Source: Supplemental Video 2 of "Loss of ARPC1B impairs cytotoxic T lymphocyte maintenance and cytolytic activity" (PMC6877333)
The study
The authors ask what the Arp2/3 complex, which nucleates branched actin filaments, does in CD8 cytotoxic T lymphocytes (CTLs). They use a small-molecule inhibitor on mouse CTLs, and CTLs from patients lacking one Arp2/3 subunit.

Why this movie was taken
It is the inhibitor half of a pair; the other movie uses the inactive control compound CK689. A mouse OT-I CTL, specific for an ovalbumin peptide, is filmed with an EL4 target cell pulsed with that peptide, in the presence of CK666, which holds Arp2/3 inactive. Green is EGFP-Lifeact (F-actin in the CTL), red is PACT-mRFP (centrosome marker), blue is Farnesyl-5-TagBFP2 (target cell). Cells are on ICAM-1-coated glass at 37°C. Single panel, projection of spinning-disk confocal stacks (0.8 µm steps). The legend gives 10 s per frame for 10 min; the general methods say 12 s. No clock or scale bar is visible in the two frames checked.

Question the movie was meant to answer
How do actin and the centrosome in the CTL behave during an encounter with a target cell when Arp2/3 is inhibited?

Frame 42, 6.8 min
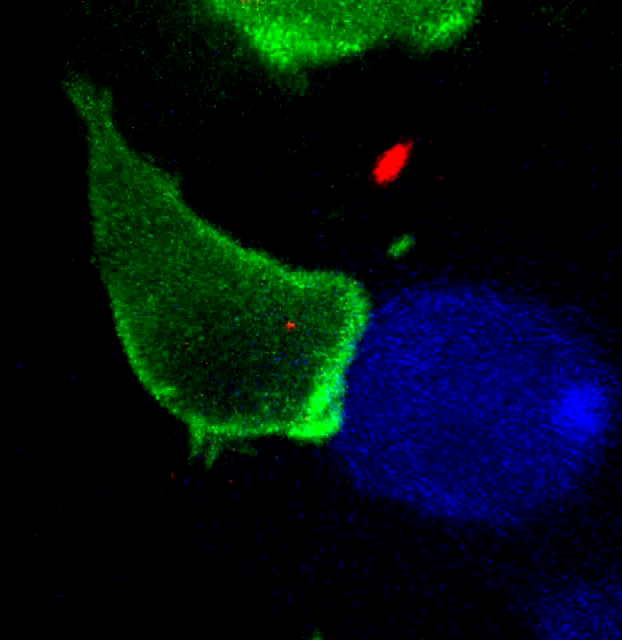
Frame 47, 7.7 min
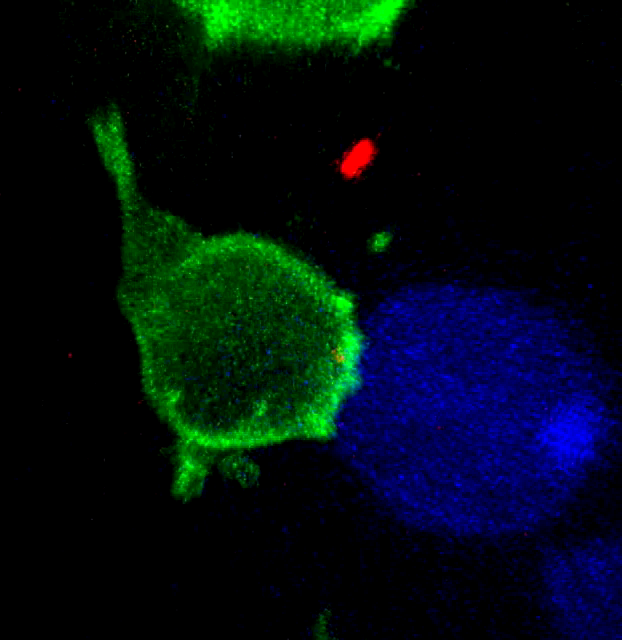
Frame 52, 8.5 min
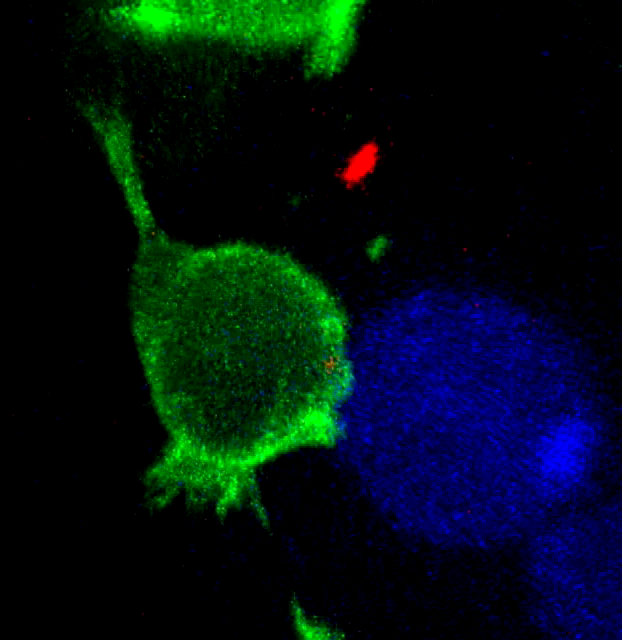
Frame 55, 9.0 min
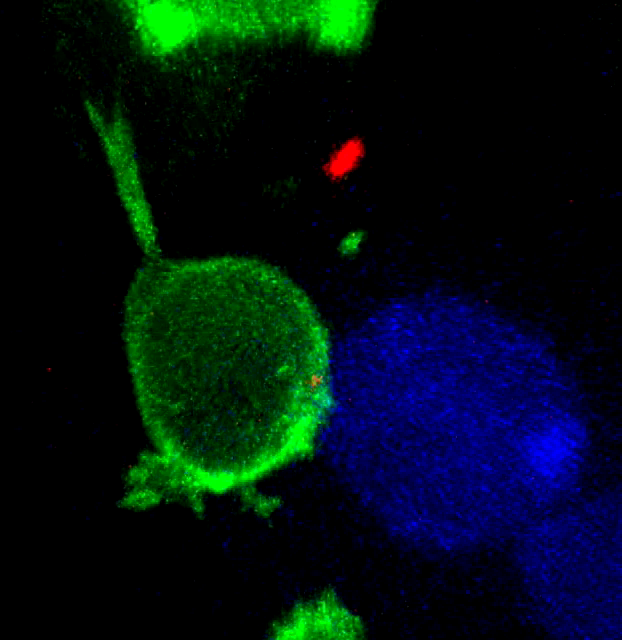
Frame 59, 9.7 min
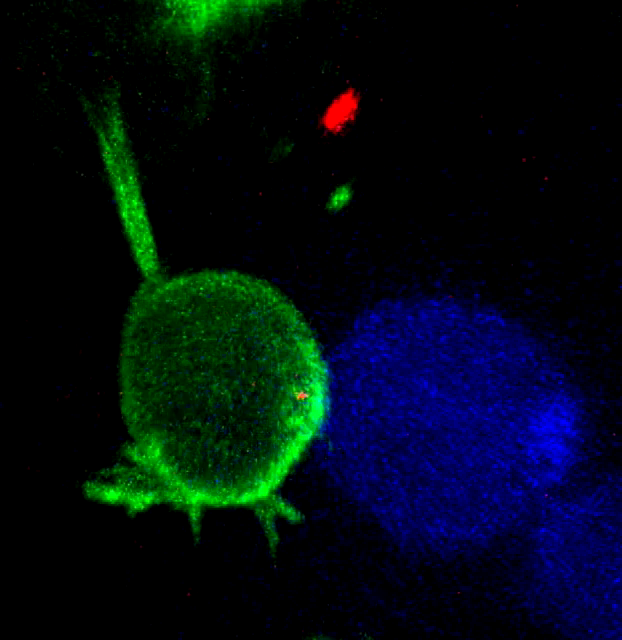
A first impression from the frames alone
The centrosome reaches and holds the synapse while Lifeact at the contact thins only briefly and refills. Seen: the PACT spot runs almost straight to the interface between about 6.2 and 7.3 min and then stays at the contact side. A Lifeact band stays between it and the target edge, dims partly at about 8.0-8.7 min, and is bright again by 9.7 min. Known: in untreated CTLs, centrosome arrival and central actin depletion normally occur together. Inference: under CK666 the two steps may be separable, with microtubule pulling intact but sustained actin clearance lost. Alternatives are a small central gap hidden by the side-on projection, or a fluctuation that does not depend on the drug.

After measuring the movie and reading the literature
Cell's centrosome docks behind actin that barely clears
In one drug-treated killer T cell the centrosome docks at the target while the actin there thins by about a third for under a minute and then refills; the one control cell clears further, as its centrosome arrives, but with one cell per condition the drug cannot be held responsible.

First, what could not be tested: there is one CK666 and one CK689 conjugate, no z-stack and no granule marker. So the drug's role, the pulling mechanism and a hidden central gap all remain open.

What the first reader saw is real in 1 of 1 CK666 cells. The centrosome crosses the cell almost straight (157 px path for 156 px net, frames 37-44) while the cell mask's centre moves 28 px, and stays by the target in 18 of 18 later frames. Lifeact at the nearest contact point is 2.07 times distal cortex on arrival, 1.34 at frames 52-55 and 2.04 at 59-61, with noise of 0.14 and a flat distal cortex. The dip is broad and shallow: the middle-to-end contrast of the contact changes little.

Does the control differ? Partly. Its contact is also bright as the centrosome nears the target (1.43, frames 43-46), then thins to 1.08 and 1.00. But the centrosome is then still 49-62 px from the CTL edge, and closes to 32-37 px as actin thins. So in the control, clearing goes with the final approach; in the CK666 cell it trails arrival by 70-110 s and never reaches the distal level. The control's later rise to 1.15 is within noise and comes as its centrosome backs off. An early face-on ring in the control has no counterpart under CK666. These differences fit the proposed separation, but also fit ordinary cell-to-cell variation: half of control conjugates in the paper have accumulated actin. The two human movies lack a centrosome marker.

The paper shows this very cell in Figure 3C, with the centrosome arrowed behind bright actin, and counts actin class and centrosome position separately, not jointly. Its population data show fewer rings and slightly poorer centrosome polarization under CK666, so 'pulling intact' is too strong. By matching times, its stills miss this cell's minimum and the control's thinning. Supplementary figure images were not opened, only their legends.

In untreated CTLs clearing comes at about 52 s, lasts through the centrosome's transit, and recovers after secretion. That centrosome polarization can proceed without Arp2/3 is in the title of a 2007 paper, not open here, and a review gives the task to formins. What is left as new is the timing within one cell: docking first, shallow thinning after, refilling with the centrosome held. I rate it a new case of a known kind, with a 14% chance that the reversed order is a true effect of Arp2/3 inhibition.

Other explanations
1. CK666 uncouples centrosome arrival from sustained clearing (about 15%). For: items a-d above; 1 of 1 cell. Against or missing: n=1 per condition; the paper finds polarization itself somewhat reduced (53% versus 40% distal), so 'pulling intact' is not the population result; no joint per-conjugate count, en face view or second cell can be had here.
2. Contact rotation or a travelling actin patch, independent of drug and centrosome (about 17%). For: the bright lower patch shifts along the contact, frames 51-59; dip is broad. Against: dip lies close to PACT in the kymograph.
3. Bleaching, focus or display artefact (about 3%). Against: distal cortex flat.
Overlapping with all: a small central gap hidden by side-on projection and 0.8 µm steps (perhaps 40% that one exists at 50-55). Needs the z-stacks, which are not available.

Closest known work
Nearest opened: PMC6877333 (source): same cell pictured, both steps counted separately; left as new is only the within-cell timing in one cell.
PMC4448150 Ritter 2015 (opened, passages): untreated CTLs clear at 52 s, stay low during transit (n=16), dock at about 5.8 min, mean speed 2.5 and up to 5 µm/min; actin recovers after secretion; in TIRF, recovery goes with microtubules leaving. Same readouts; no inhibitor, and the reverse order.
PMC3708132 (opened, passages): review; formins needed for centrosome polarization but not synaptic actin, which Arp2/3 controls. Gomez 2007 (PMC2836258) not open; its title, in PMC8873515's references (opened), says polarization is Arp2/3-independent. Same principle; live actin timing differs.
PMC6608937 (opened): actin clearance coupled to dynein and centrosome; drugs on F-actin dynamics impaired both, which speaks against easy uncoupling.
PMC8302442 (opened): strong-peptide CTLs dock within 600 s in 80%.
PMC4312978 (opened): review, formins in centrosome control.
PMC4802043, PMC6162341: search abstracts only. Ritter 2017 PNAS on actin recovery: seen as a citation only.

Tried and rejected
My first draft said the control 'also docks behind bright actin and refills'; withdrawn, because its PACT is still 49-62 px from the CTL edge when actin is bright and the refilling is within noise. Rim-mean measure blunt in projection; peak-along-normal profile used, which does detect the visible CK689 thinning (0.80, frame 48). Geometric-centre check stopped at CK689 frame 43, so it gives no control value for docking; it also shows CK689 mid/far near 1.0 already at frames 37-38. CK689 values of 0.31-0.41 at frames 40-42 not used: the nearest contact point lay at the synapse edge. Fast docking as a drug effect rejected: one cell, rough scale; the CK689 maximum speed of 5.9 µm/min occurs during migration.

